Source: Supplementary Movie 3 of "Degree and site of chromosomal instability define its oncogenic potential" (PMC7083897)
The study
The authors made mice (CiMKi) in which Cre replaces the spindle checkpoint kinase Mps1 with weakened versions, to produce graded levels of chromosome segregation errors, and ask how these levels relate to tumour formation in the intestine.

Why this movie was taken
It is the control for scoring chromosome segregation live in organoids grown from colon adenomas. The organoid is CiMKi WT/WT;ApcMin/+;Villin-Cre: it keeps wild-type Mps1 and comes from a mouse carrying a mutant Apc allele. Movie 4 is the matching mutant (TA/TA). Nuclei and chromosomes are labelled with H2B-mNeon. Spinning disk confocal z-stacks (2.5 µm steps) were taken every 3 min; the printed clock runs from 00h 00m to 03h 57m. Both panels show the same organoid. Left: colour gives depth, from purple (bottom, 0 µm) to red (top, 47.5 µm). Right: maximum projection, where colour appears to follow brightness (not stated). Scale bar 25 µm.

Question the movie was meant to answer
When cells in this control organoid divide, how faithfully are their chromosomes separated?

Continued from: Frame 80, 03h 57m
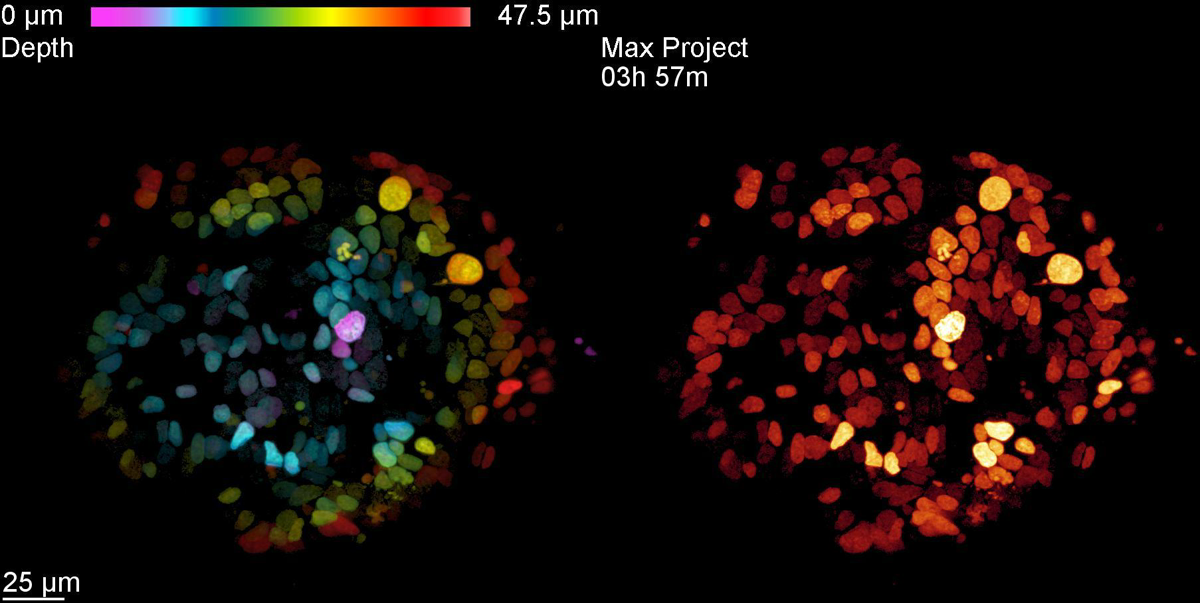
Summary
This adenoma epithelium keeps cycling, probably driven by Wnt signalling after Apc loss. Wild-type Mps1 should hold each cell before anaphase until its kinetochores attach; the movie shows chromatin, not the checkpoint itself. Most cells stay in interphase while scattered cells divide, about sixteen in four hours. One beside a large bright nucleus forms a plate at 6–9 min, separates by 15 min and has two smooth nuclei by 30 min. Others separate at about 18 min (side rim, near the top of the stack), 33–36 min (three cells), 1h 15m–1h 24m (five cells in a burst), 1h 57m (opposite flank), 2h 06m (deep), 2h 21m (dim, side), 2h 33m (side rim), about 3h 00m (top of the stack) and 3h 51m (opposite flank). Anaphase came roughly 12–21 min after first visible clumping wherever this could be timed, so no long checkpoint arrest was seen. Daughters then rounded and decondensed. One nucleus fragmented by apoptosis at 1h 30m–1h 42m, and a second probably began to die at 2h 48m. The large central nucleus probably entered prophase by 3h 57m.

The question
Partly answered. In about ten anaphases both sisters could be seen, and none showed a persistent bridge, detached chromosome or obvious micronucleus; the clearest are at 15 min, 1h 57m, 2h 06m and 2h 33m. That supports mostly faithful segregation with wild-type Mps1. Several cells show trailing arms in the first anaphase frame that are gone within 3–6 min. The division beside the very bright pair at 1h 18m probably shows the same, but a brief laggard is possible, so it stays unscored. The remaining divisions were overlapped, aligned with the viewing axis or cut by the top of the stack. In the mutant Movie 4, at similar magnification, at least one anaphase leaves a stray chromatin body beside a daughter, so an error of that size can be seen. Projection, crowding, 3 min sampling and one organoid prevent an error rate; that needs many more divisions of both genotypes.

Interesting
First, a few nuclei are far larger than their neighbours and persist throughout. They may be polyploid, perhaps after failed cytokinesis or endoreplication; confidence is moderate for unusual size, low for ploidy. The central one apparently preparing to divide makes this testable: image longer with a membrane and centrosome marker, and count chromosomes by FISH.

Second, two interphase nuclei pass through a bright-rimmed, hollow stage and then fragment. The largest body from the first ends about 12 µm higher than the row it left, which suggests extrusion into the lumen; confidence in death is high. The second, from 2h 48m, shrinks to a small smooth body about a third of its former size; death is likely, but a highly unequal division is not excluded. Caspase and tubulin reporters would separate these, and matter because such a cell could be mis-scored as a segregation error.

Third, lobed bright chromatin near the lumen barely changes for almost four hours. It lies well above the nucleus it overlaps in projection, so uncleared apoptotic remains are likely; confidence is moderate. Cleaved caspase-3 staining, a viability dye and an apical membrane marker would test identity and location.

